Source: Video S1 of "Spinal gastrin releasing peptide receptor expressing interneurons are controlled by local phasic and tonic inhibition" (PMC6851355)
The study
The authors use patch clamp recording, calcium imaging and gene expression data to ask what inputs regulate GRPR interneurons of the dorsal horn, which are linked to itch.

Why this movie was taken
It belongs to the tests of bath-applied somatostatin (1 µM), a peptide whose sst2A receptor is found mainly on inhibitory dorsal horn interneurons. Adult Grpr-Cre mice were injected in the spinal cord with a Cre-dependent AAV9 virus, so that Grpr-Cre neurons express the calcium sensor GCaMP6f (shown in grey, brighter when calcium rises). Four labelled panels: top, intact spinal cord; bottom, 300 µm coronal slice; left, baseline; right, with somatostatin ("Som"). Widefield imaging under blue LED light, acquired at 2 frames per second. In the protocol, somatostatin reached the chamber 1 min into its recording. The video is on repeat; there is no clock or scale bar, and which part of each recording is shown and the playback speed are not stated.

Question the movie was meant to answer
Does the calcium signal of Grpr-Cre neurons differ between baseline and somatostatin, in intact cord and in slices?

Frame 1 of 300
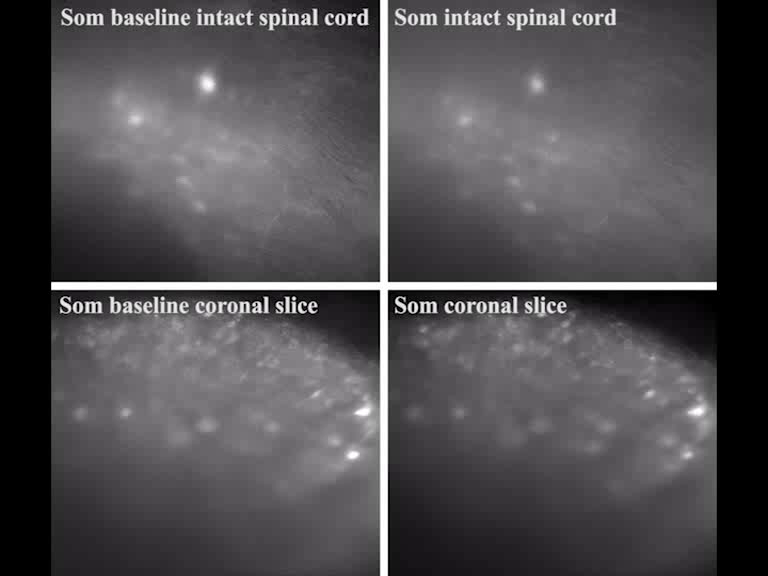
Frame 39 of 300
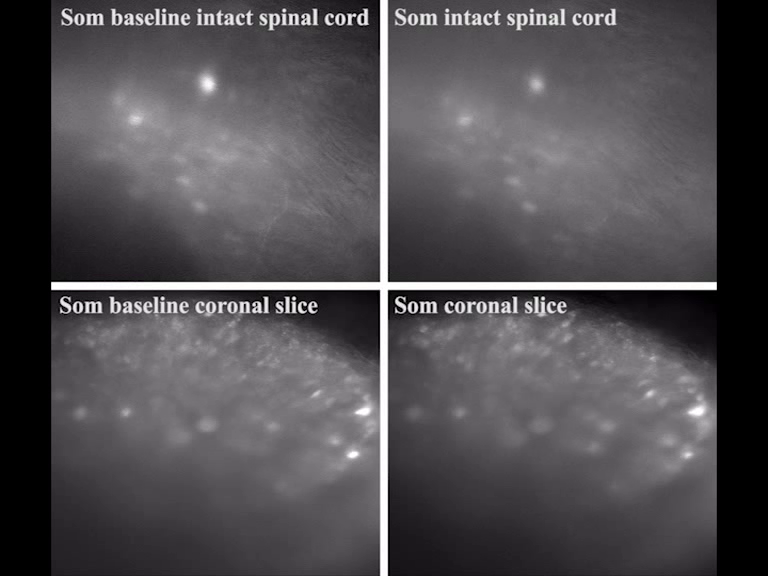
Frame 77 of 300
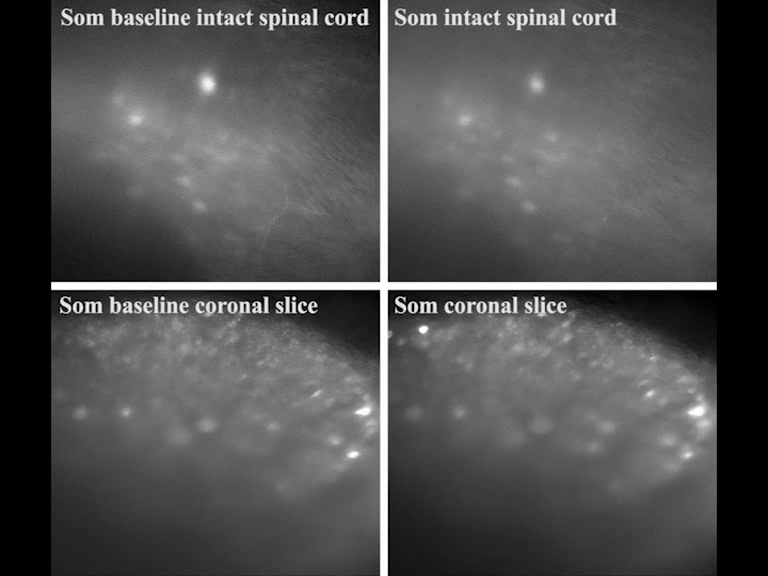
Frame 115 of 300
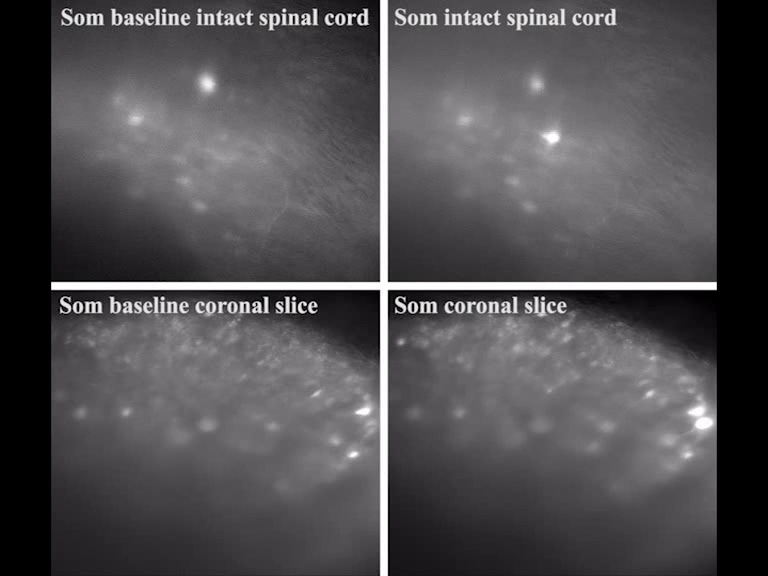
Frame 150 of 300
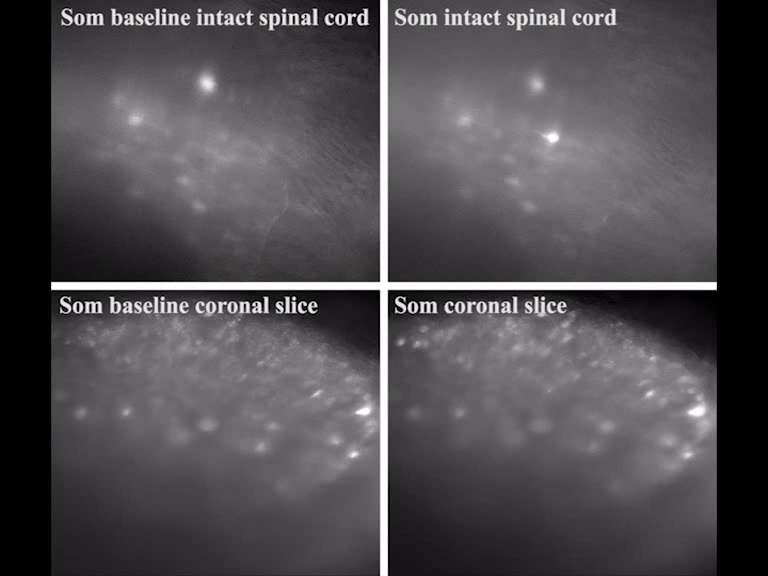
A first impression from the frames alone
Several key responses could precede peptide arrival if file frames are acquisition frames. The background gives 2 frames per second and peptide arrival at 1 min. If the clip started at the beginning of the recording and mapped one file frame to one acquired frame, the peptide would arrive at about frame 120. The first slice responder already fluctuates in frames 1-39 and flares near 77, the large edge soma is bright by 103, and the cord neuron surges between 103 and 115, all earlier than that. The mapping is not stated, so this is a conditional inference, but it bears directly on attributing these events to somatostatin. If instead the clip starts after arrival or is subsampled, the onsets could be true responses.

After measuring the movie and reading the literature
Most example flares follow presumed peptide arrival
Matching the movie to the paper's own time-scaled traces shows that each movie frame spans roughly a second, so if the clip starts with the recording somatostatin arrives near frame 50-60, and the main flares of all six neurons the paper numbers come later, although one of the six was already active before it.

Untested first: there are no raw time stamps, perfusion log, dye or vehicle switch, so neither arrival at the tissue nor the cause of any flare can be tested here.

Somatostatin is thought to silence inhibitory interneurons and so release GRPR neurons. For that reading the peptide must arrive before the cells light up. The first reader warned that if one file frame is one frame at 2 Hz, arrival falls at frame 120, after most flares.

The events are real. Slice cell S3 fluctuates early and flares at 70-85; edge soma S4 rises from 72-80; cord neuron C1 surges at about 107-115. Drift is at most about 0.25 px until one jolt at frame 219.

The mapping can be checked, because Figure 5 plots these cells with 60 s bars. Six of six numbered traces match the movie within 1.7 frames from first frame to last. The clip therefore spans about 313-353 s, or 1.05-1.2 s per frame, and Video S2 against Figure 4i gives about 1.2 s. One minute is frame 52-58, or 61 for an exact 5 min clip. If the clip starts with the recording, six of six numbered cells cross 10% after frame 58 (five of six after 61). The 1:1 premise fails.

Several measurements go the other way. At 3.5%, S3 crosses at frame 17, before the drawn bar; the paper's trace 3 shows this without comment. A second slice region has an event at frame 51. Of eight slice regions active with somatostatin at a 6% threshold, two start by frame 58, and the event rate barely changes there (3 events before, 17-21 in the longer time after). S4 oscillates at baseline with an 11% range, and unnumbered S5 flares in both panels. Active regions are nevertheless more numerous with somatostatin: 8 against 3 of 74 in the slice, 2 against 0 of 44 in the cord. That is one slice and one cord, with baseline always first, and my detector undercounts baseline activity, so I claim no drug effect.

Spontaneous bursting is the likely source of S3's early signal: the paper reports 35% of slice cells active without drug, and drug-free bursting in dorsal horn slices is known. For the cord, the bar starts before the trace, so peptide may have been present throughout. How a mean reaction time of 5.8 min was counted is also unclear.

Verdict: observation confirmed; the timing worry is largely removed by the paper's own figure; a modest attribution caveat remains for individual slice cells. Low interest.

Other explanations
1) One file frame is one acquired frame, arrival at 120. For: frame rate and arrival time in Methods. Against: the 60 s bars of Fig 5b and 5e and the 50 s bar of Fig 4i would all have to be wrong by about 2-2.4 fold. About 4%.
2) Clip starts after arrival, so early S3 activity is drug-driven. For: cord bar starts before the trace; 15 min of recording and mean reaction time 5.8-5.9 min, hard to reach in one 5-6 min clip. Against: slice bar starts about 40-60 s into the traces. About 30% for cord, 10% for slice.
3) Some slice flares are spontaneous slow bursts. For: S3 active before the bar; S4 oscillates at baseline (11% range); S5 flares in baseline too; 4 of the 5-6 slice regions active at baseline at 3.5% are also active with somatostatin; weak rate change at arrival; drug-free bursting in Video S2. Against: more active regions with somatostatin, 8 against 3 of 74 in slice and 2 against 0 of 44 in cord, but one preparation each and baseline came first. About 45% for at least one numbered slice cell.
4) Motion, focus or bleaching: explains the frame-219 step and dips in static bright cells, not these flares.

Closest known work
PMC6851355 (opened; the source) is nearest: same cells, same traces, time bar. What it leaves unsaid: the video's time compression, S3's pre-bar activity and S4's baseline oscillation.
PMC6021406 (opened): spontaneous discharges, including bursts, in mouse superficial dorsal horn slices without drug. Same kind of background activity; differs in being electrical, in unidentified cells, without somatostatin.
PMC6616317 (opened passages): GRPR neurons become spontaneously active after repeated GRP-neuron stimulation or GRP. Same cell type and slow activity; different trigger.
PMC9756441 (opened passages): GRPR cell identity; only reference-list matches to my search words.
PMC6825123 (abstract only): GABAergic inhibition of GRPR neurons. Nothing biological is left as new.

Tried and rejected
No repeated segment in the 300 frames. Drift and focus: only the frame-219 jolt matters. Background trends: both baseline panels fall; slice-somatostatin background rises from frame 1, before presumed arrival; cord falls then rises. Their cause is unknown and I did not date arrival from them. My first count stopped at frame 215 and gave baseline 2, somatostatin 8; the rerun over all frames and three thresholds raises baseline to 3 and replaces it. The detector misses S5 (panel edge) and, at 6%, S4's baseline oscillation, so it undercounts baseline activity. A pre/post rate test in the slice did not show a clear step. Figure landmarks were read by eye because the figures could not be loaded into the sandbox.

